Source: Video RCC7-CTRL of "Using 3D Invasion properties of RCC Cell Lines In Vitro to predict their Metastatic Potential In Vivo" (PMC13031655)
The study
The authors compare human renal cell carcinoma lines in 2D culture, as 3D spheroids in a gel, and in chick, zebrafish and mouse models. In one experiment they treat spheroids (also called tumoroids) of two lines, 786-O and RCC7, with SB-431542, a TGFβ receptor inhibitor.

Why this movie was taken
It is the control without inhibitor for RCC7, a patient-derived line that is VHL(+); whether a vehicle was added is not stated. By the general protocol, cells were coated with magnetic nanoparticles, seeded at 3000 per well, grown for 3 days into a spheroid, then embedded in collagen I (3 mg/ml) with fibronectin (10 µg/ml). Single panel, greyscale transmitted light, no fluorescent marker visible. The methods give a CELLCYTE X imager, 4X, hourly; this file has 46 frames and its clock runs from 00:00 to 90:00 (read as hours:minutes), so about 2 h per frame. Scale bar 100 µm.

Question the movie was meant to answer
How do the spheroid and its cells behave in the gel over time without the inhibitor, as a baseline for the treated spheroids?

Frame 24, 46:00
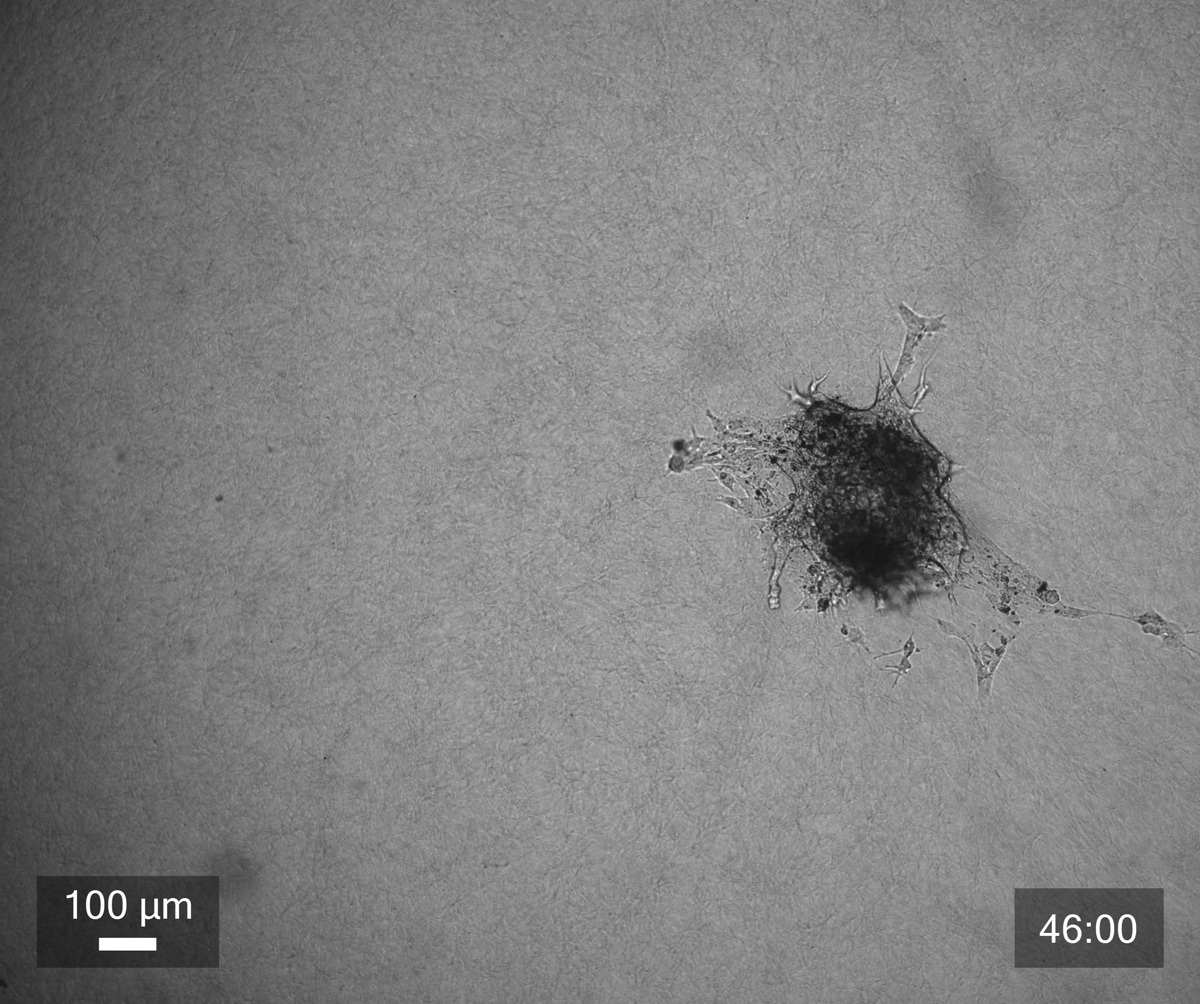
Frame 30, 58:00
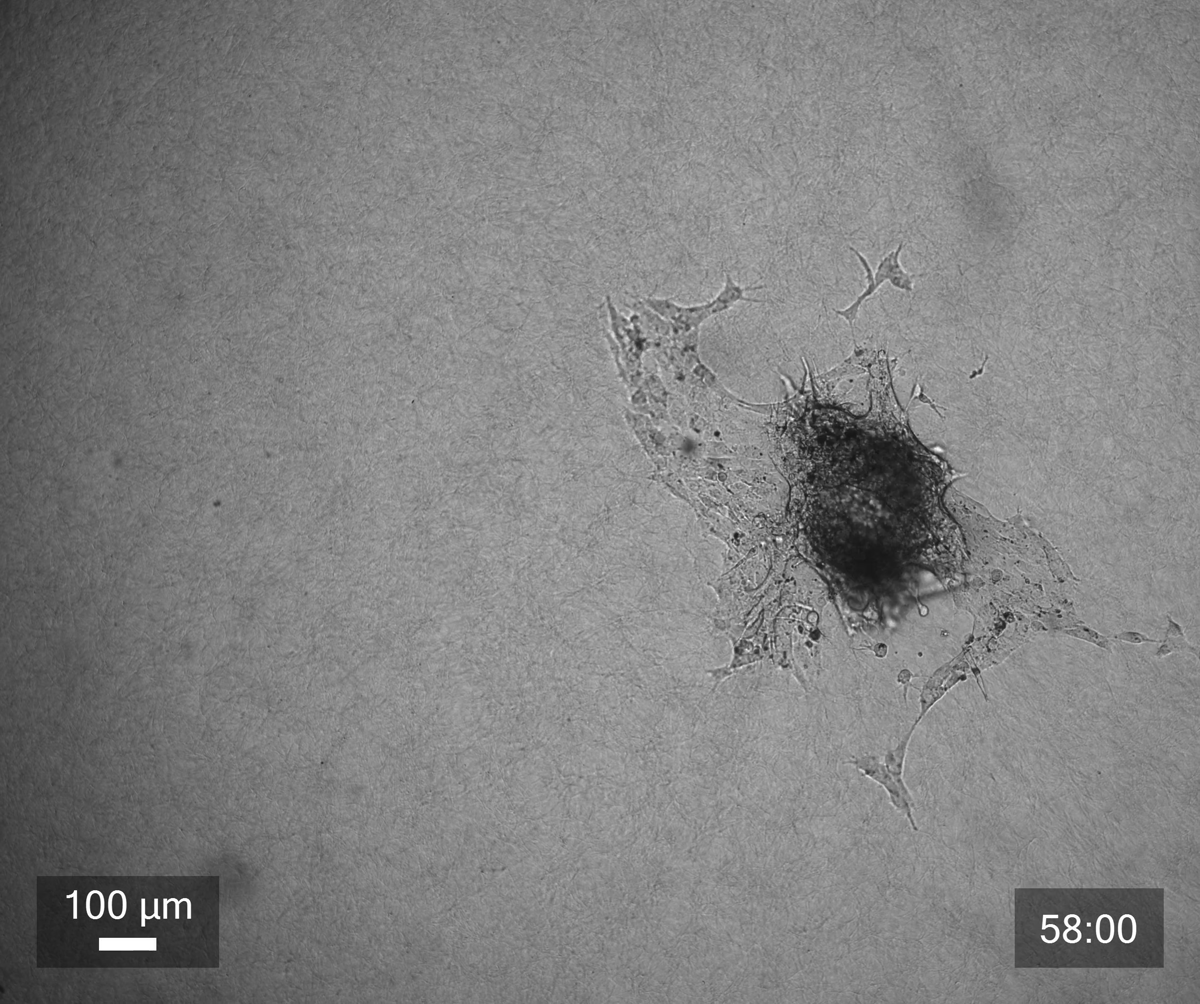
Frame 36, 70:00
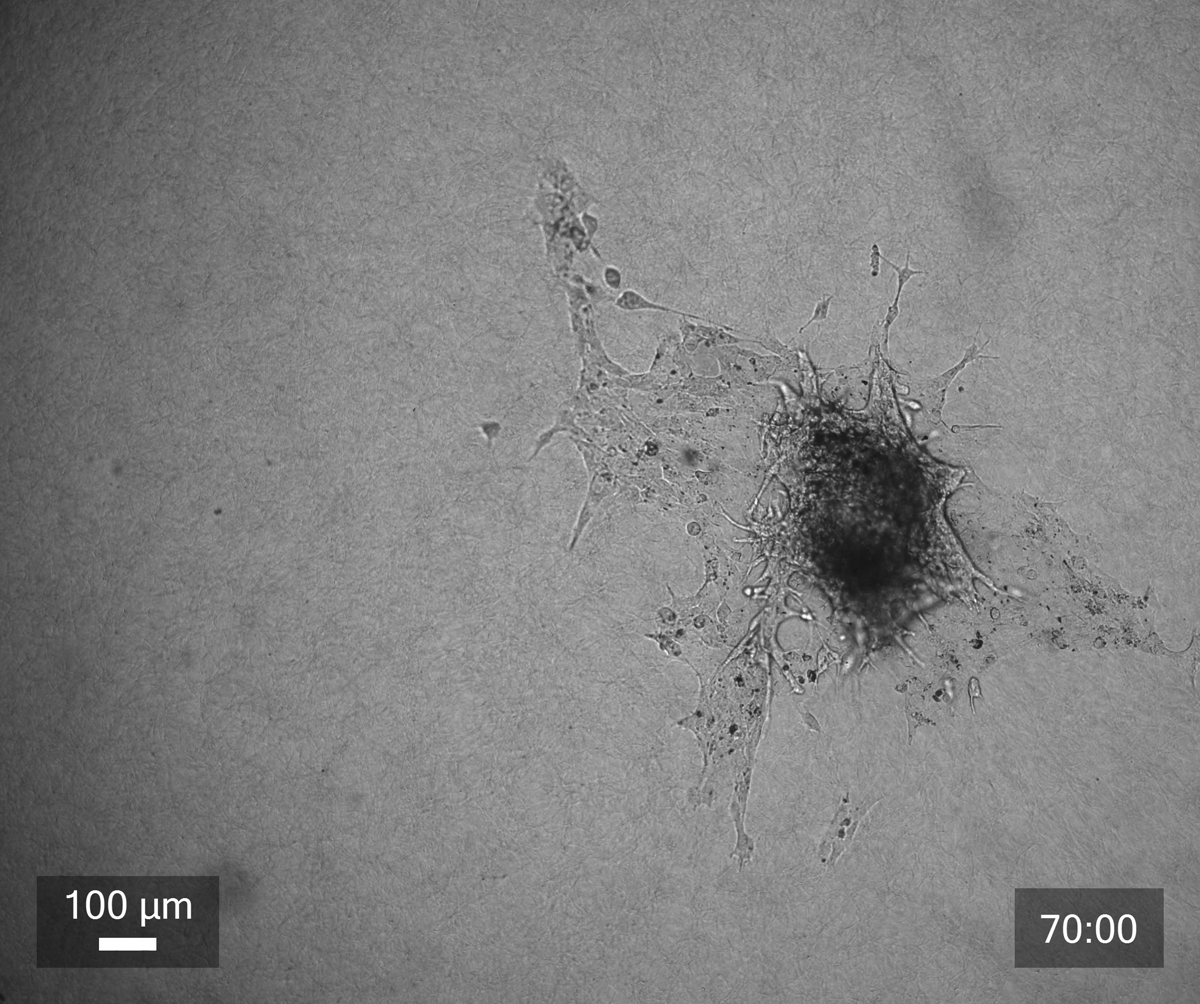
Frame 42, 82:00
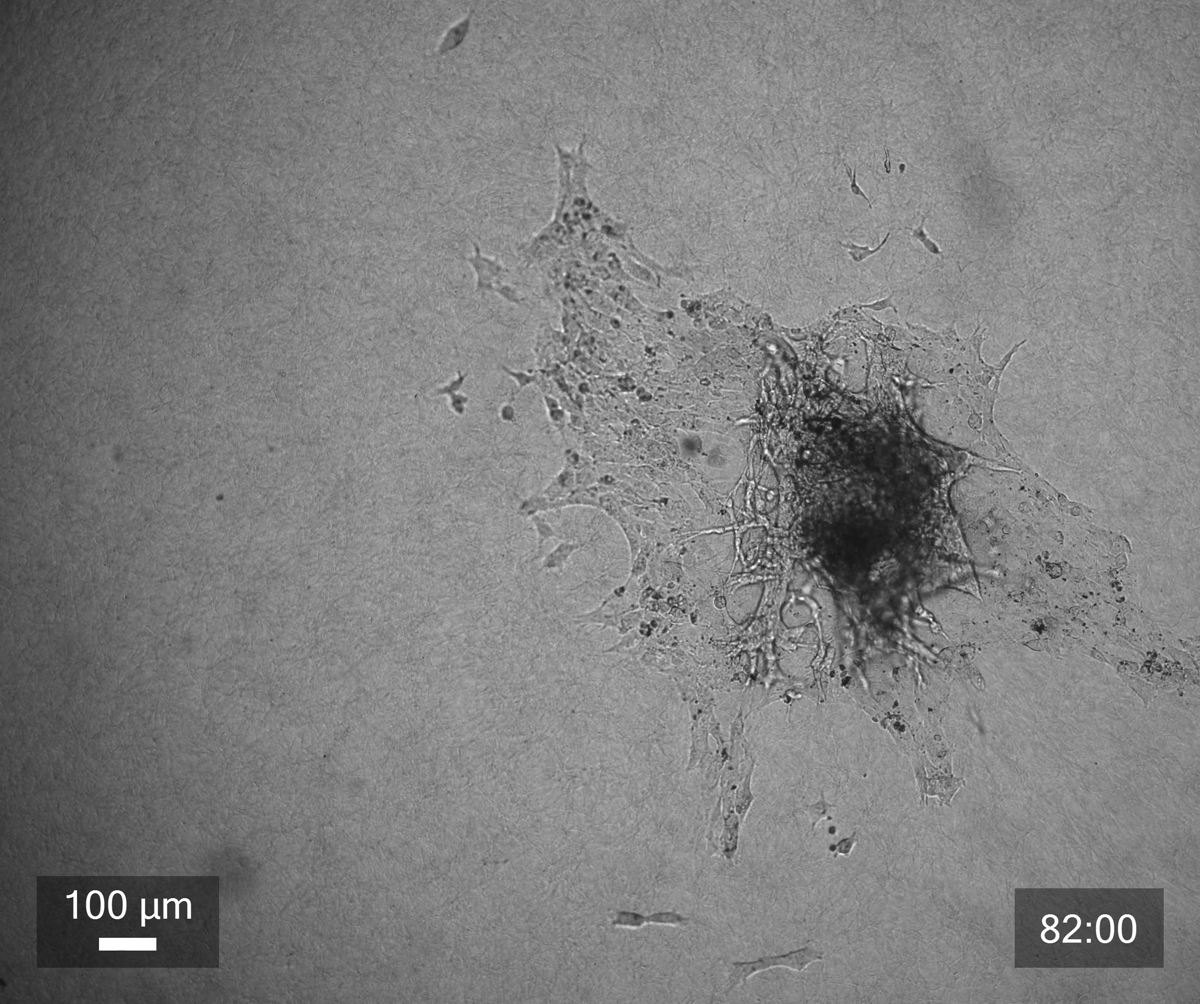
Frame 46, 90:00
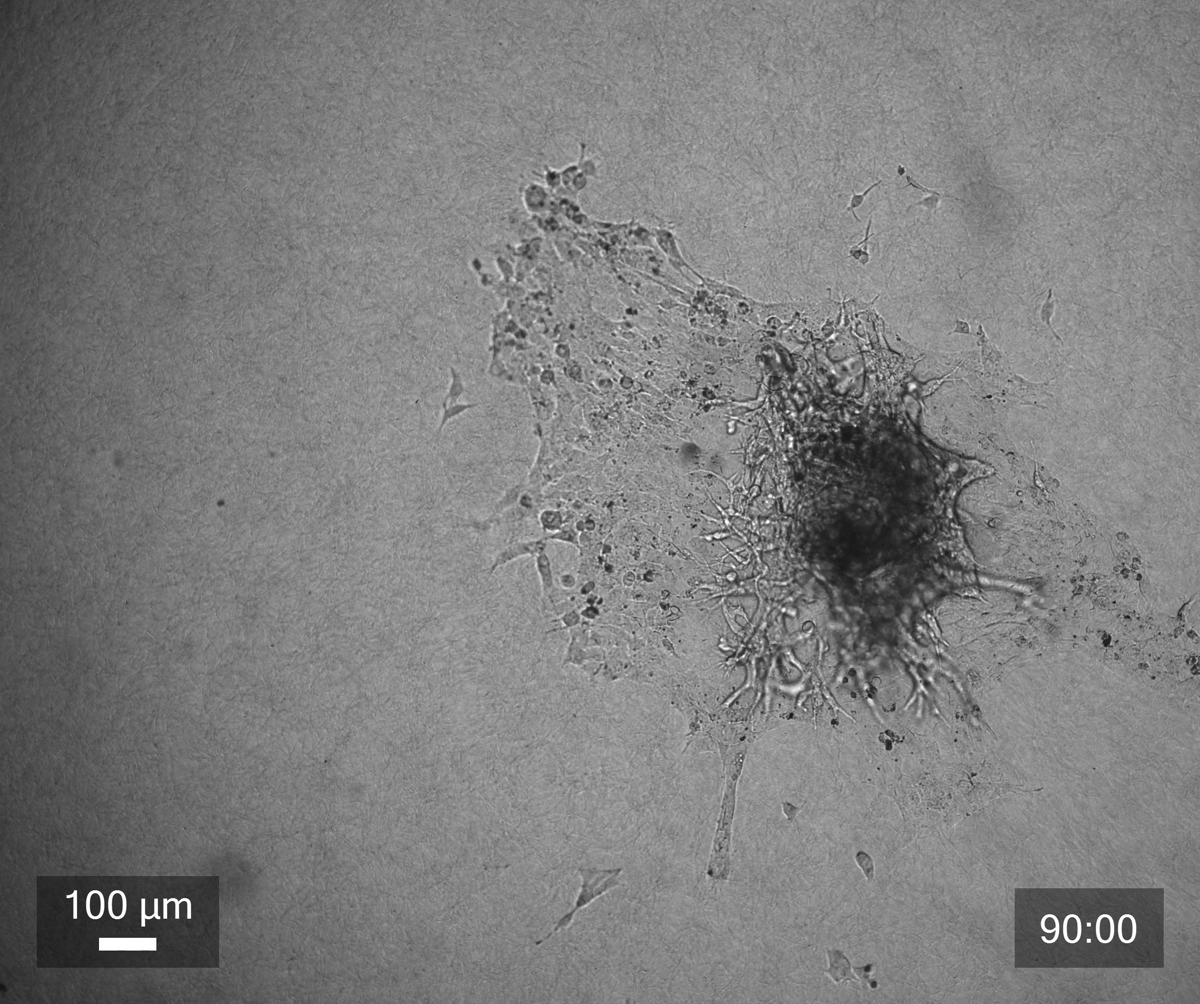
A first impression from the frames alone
Thick, smooth, branching cords resembling tubular morphogenesis grow beside a flat migrating sheet. Seen: from about 54:00-58:00, refractile, even-width, forked cords leave the core. They multiply and interlace by 70:00-90:00, staying within roughly 100-150 µm of it, while flattened cells go several times farther. Known: normal kidney epithelia such as MDCK form branching tubules in collagen when stimulated with HGF. Inference: RCC7 may run a residual branching-tubule programme within the gel while other cells crawl along an interface. The cords could equally be solid multicellular invasion strands.

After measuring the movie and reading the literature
Branching cell cords beside a flat migrating sheet
In one untreated kidney cancer spheroid in collagen, branching cords grow near the core while a flat sheet spreads farther; they look most like ordinary invading strands, but whether they are tubules could not be tested.

Whether these cords are tubules could not be tested. That needs depth, actin and a lumen or polarity marker; the movies are 4X transmitted light without z-stacks, and my calls are used up.

What is seen, in this one RCC7 control movie: after about two days in collagen the spheroid grows out in two ways. Flattened cells spread as a thin sheet several hundred micrometres from the core, and bright forked cords build a mesh on the left flank and base. Detected ridge length within 150 um of the core rises from 160 um at frame 10 to 3,250-3,540 um at frames 45-46, with a dip at frames 30-32. Cell-free gel is blank in 13 of 15 sampled frames. Short spikes are present by 48:00, and many cords taper, so 'even width' is only partly right. Confinement to 100-150 um is an eye estimate: the detector also marks sheet cells and did not confirm it.

The best reading, at about 70%, is ordinary invasion strands in the gel with surface spreading beside them. Tips are fine and tapering. Basal cords are blurred where the sheet is sharp, which suggests different depths but was not measured. Strands with a flatter sheet are clear by eye in 3 of 5 other movies, including RCC10 and one of two untreated 786-O movies, weak in RCC7 with inhibitor and not clear in 786-O video 1. Low E-cadherin and high N-cadherin and MMP-2 fit invasion strands.

Several results do not help this reading. Cord width equals that of elongated objects far from the core, but a single filter scale may force that. Overlap between frames falls to near chance by 16 h, but uncorrected drift could cause it. Some basal cords are blunt, and a loop remains recognisable through frames 40-45. RCC7 vimentin is low. A tubule programme therefore stays possible, at about 15%.

The paper measures length, area, speed and tracks. Fig. 1A and Fig. S4A show thick arms or strands within a thinner halo, without naming them. The nearest paper opened, PMC1919349, describes branched, spindly 786-O cells on collagen; a 1999 report of HGF-induced branching in renal carcinoma cells is known here by title only. What remains new is one time course of cords and sheet together. If the sheet does lie on a surface, maximum invasion length would partly measure crawling; that is a question for a z-stack, not a result.

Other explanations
1. Residual renal branching-tubule programme (polarised cords, with or without a lumen), about 15%. For: forked interlacing shape in collagen, blunt even basal cords, a loop lasting frames 40-45, branching of renal carcinoma cells under HGF reported by title (ref 34). Against: similar strands in RCC10 and one of two untreated 786-O movies; low E-cadherin; no HGF addition found in the passages read. No lumen is resolved, but a narrow one would not be at 4X, so this is not evidence against. MET or HGF was not measured in the passages read.
2. Cords follow collagen tracks or tension from the core, about 10% as main cause, possibly contributing. For: straight spikes and concave edges on the right. Against: curved looping cords at the base. Collagen was not labelled, so untested.
3. Focus or optical artefact, under 5%. Against: cords fork and extend from frame to frame; cell-free gel has no ridge in 13 of 15 frames.

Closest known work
Nearest paper opened: PMC1919349 (passages): 786-O on collagen I is disorganised, branched and spindly, and VHL restoration gives polygonal monolayers. Same: branched renal carcinoma cells on collagen. Differs: 2D surface, no spheroid; RCC7 here is VHL(+). 
PMC1764426 (passages): MT1-MMP-driven RCC invasion and degradation of collagen I. Same: RCC in collagen I. Differs: no strand shape in the passages read.
PMC11465592 (passages): 786-O and ACHN invade from a dense collagen mass. Differs: no cord-plus-sheet outgrowth in the passages read.
Koochekpour et al. 1999, Mol Cell Biol: NOT opened, not found by search, known only by title as cited in PMC1764426 and PMC1919349: VHL inhibits HGF-induced invasion and branching morphogenesis in renal carcinoma cells. It is probably the closest and could hold the same shape.
PMC6405134 (abstract only): normal RPTEC form lumenised tubules in gel with HGF. PMC13639091 (abstract only): collective spheroid invasion into collagen.
Left as new: only the time course of cords and sheet side by side in this RCC7 movie.

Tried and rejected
First ridge detector returned zero everywhere, including on visible cords; discarded. A check crashed. The second detector follows near-core cords but also marks rounded cells; in RCC7 video 2 it finds ridges in control gel (48-671 um/mm2) and follows a frame-edge line. Its node counts are therefore not comparable between movies. As measured, main frame 46 has 55 nodes, SB-431542 20, 786-O control 27, RCC10 26 at its last frame, and RCC7 video 2 102-130 at frames 75-90; the last figure goes against my eye impression that the main movie is the most branched, so that claim is withdrawn. SB-431542 comparison rejected: one spheroid per arm, different starting shapes, bubble in the treated well. Width and long-lag persistence are too weak to decide between strands and tubules.

